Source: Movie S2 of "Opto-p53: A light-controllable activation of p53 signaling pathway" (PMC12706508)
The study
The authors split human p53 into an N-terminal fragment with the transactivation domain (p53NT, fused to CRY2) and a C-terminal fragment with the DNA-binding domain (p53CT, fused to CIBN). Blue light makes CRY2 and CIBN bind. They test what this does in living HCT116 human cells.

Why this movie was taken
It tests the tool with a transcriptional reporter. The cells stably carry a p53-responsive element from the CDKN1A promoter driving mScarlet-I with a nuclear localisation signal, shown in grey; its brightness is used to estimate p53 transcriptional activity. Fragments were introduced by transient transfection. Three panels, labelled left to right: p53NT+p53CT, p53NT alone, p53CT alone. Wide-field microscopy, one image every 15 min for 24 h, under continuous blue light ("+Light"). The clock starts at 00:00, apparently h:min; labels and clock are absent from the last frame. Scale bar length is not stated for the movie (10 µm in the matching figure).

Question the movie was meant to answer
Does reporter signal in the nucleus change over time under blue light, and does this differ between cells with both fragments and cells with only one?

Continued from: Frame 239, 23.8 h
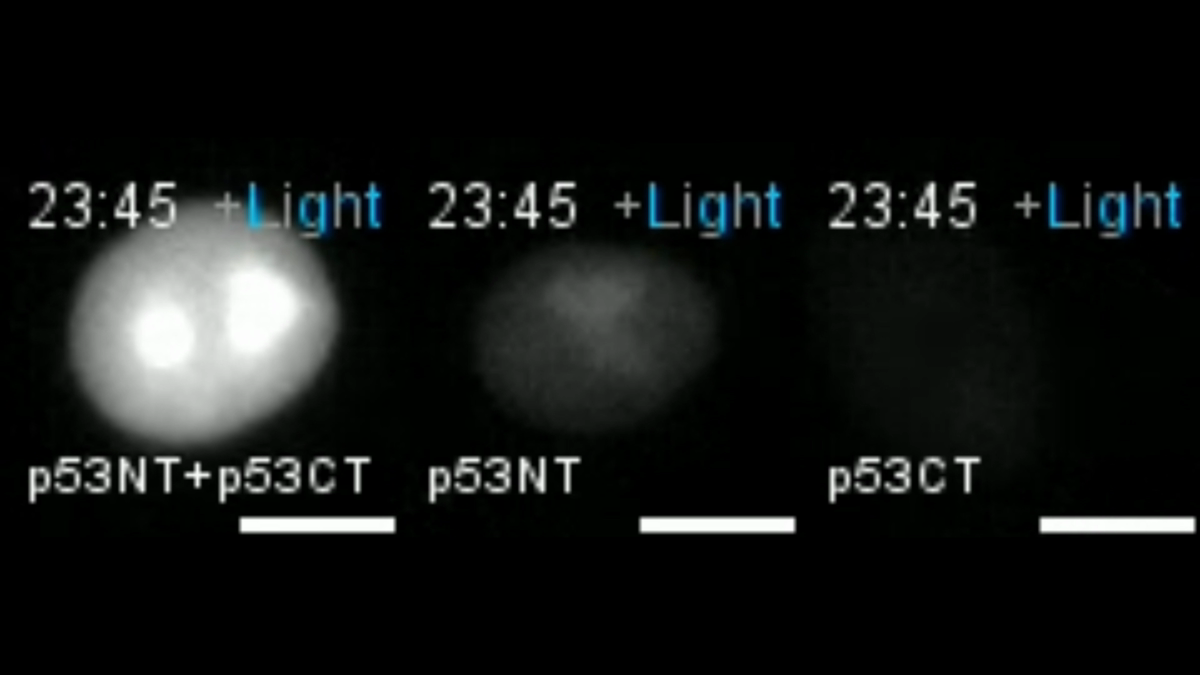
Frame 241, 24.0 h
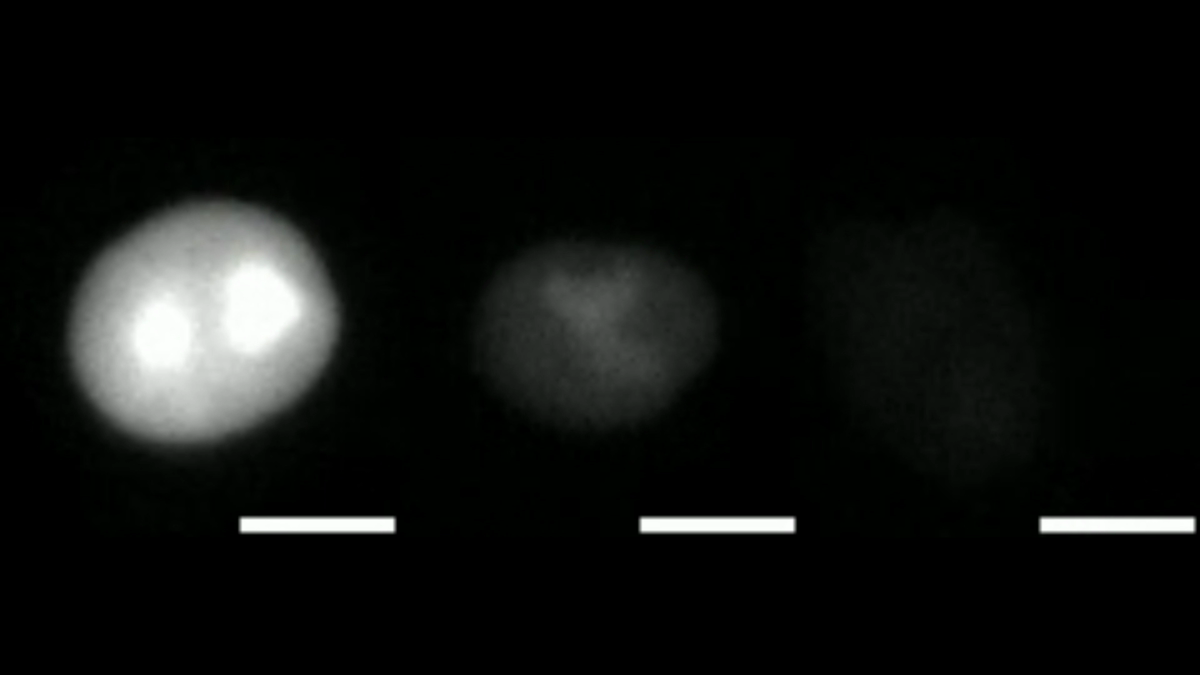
The system does not visibly change in this last quarter hour. The cell with both fragments keeps its high nuclear mScarlet-I, and any slight brightening of the nucleoplasm is too small for a single step to count as new synthesis. Its two saturated probable nucleoli stay separate, and the blunter one keeps its shape, so the probable fusion product is stable.

The p53NT nucleus stays at its modestly raised level, still several times dimmer than the two-fragment nucleus. The p53CT nucleus is just discernible as a broad, very faint oval, so this probable daughter cell still has an intact nucleus holding a little reporter; its low signal is not simply the cell leaving view.

The light label is missing here along with the clock, but this says nothing about p53. CRY2-CIB1 pairs have a half-life of about 6 min in the dark in other work (PMC10656424), so many could separate in 15 min if illumination had stopped, yet a stable reporter would barely fall. Loss of activity would need a longer dark period, and probably a short-lived reporter or direct mRNA readout, to be seen.

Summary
P53 activates transcription by coupling DNA binding to coactivator recruitment. Here CRY2-CIBN pairing under blue light should rejoin these split functions at the CDKN1A element, and nuclear mScarlet-I accumulates the output. All three cells began dim, the two-fragment cell being the brightest by up to twofold. That cell's total reporter started to grow at about 2-3 h, rose most steeply around 7.5-8.5 h, slowed after 12 h and was near a plateau from about 16 h. By 24 h its nucleoplasm was more than five times, and its total at least eight times, the early level. Later swings in its brightness mostly run opposite to nuclear area, so they probably reflect shape or focus. The lag probably reflects activator assembly, then mRNA and protein build-up. Because the reporter is probably stable, its level shows accumulated synthesis minus loss, not momentary p53 activity. Reporter also concentrated in probable nucleoli, two of which appeared to merge at about 19.25 h. The p53NT cell gained slowly, to about 1.6 times its early level. The p53CT cell probably divided at about 10.5-11 h, which halved its nuclear reporter; the daughter nucleus then dimmed as it expanded, without losing its total.

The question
Yes, in these cells: nuclear reporter rises strongly under blue light only with both fragments. The 0 h frame shows low starting levels, 6 h a clear separation, and 15, 21 and 24 h a large, lasting difference. p53NT rises only slowly, and p53CT shows no more than a slight gain in total before and after division, so neither half, nor light alone, strongly activates the promoter. This fits reconstituted p53 activity.

The movie answers the time course and the difference clearly for these cells, but only partly for the tool. It shows one cell per condition, without fragment levels, and the p53CT cell's probable division accounts for much of its fading. Without a dark two-fragment control, it cannot show that pairing required light.

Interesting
First, the probable nucleoli hold more reporter than the nucleoplasm, and two seem to merge at about 19.25 h into a body that becomes blunter over the next hours. The basic NLS may bind nucleolar RNA, and human nucleoli take hours to round after fusing (PMC6879204). I am moderately sure; saturation or overlap in depth could mislead. Test with a nucleolar marker, unsaturated z-stacks and another NLS.

Second, the p53NT cell is not completely silent: its reporter grows about 1.6-fold over the day, in an early and a late phase. Basal synthesis could explain this, as could a mild endogenous p53 response to light, or p53NT binding MDM2 and sparing endogenous p53. My confidence in the gain is moderate, in any cause low. Test in many cells, with untransfected and dark controls, a p53NT mutant unable to bind MDM2, and p53-null cells.

Third, the two-fragment cell does not divide in 24 h, while the p53CT cell probably does. Endogenous p21 could be arresting it, but the p53NT cell does not divide either, so confidence is low. Test by tracking many cells with a cell-cycle reporter and p21 staining, in light and dark, with and without p21 knockout.

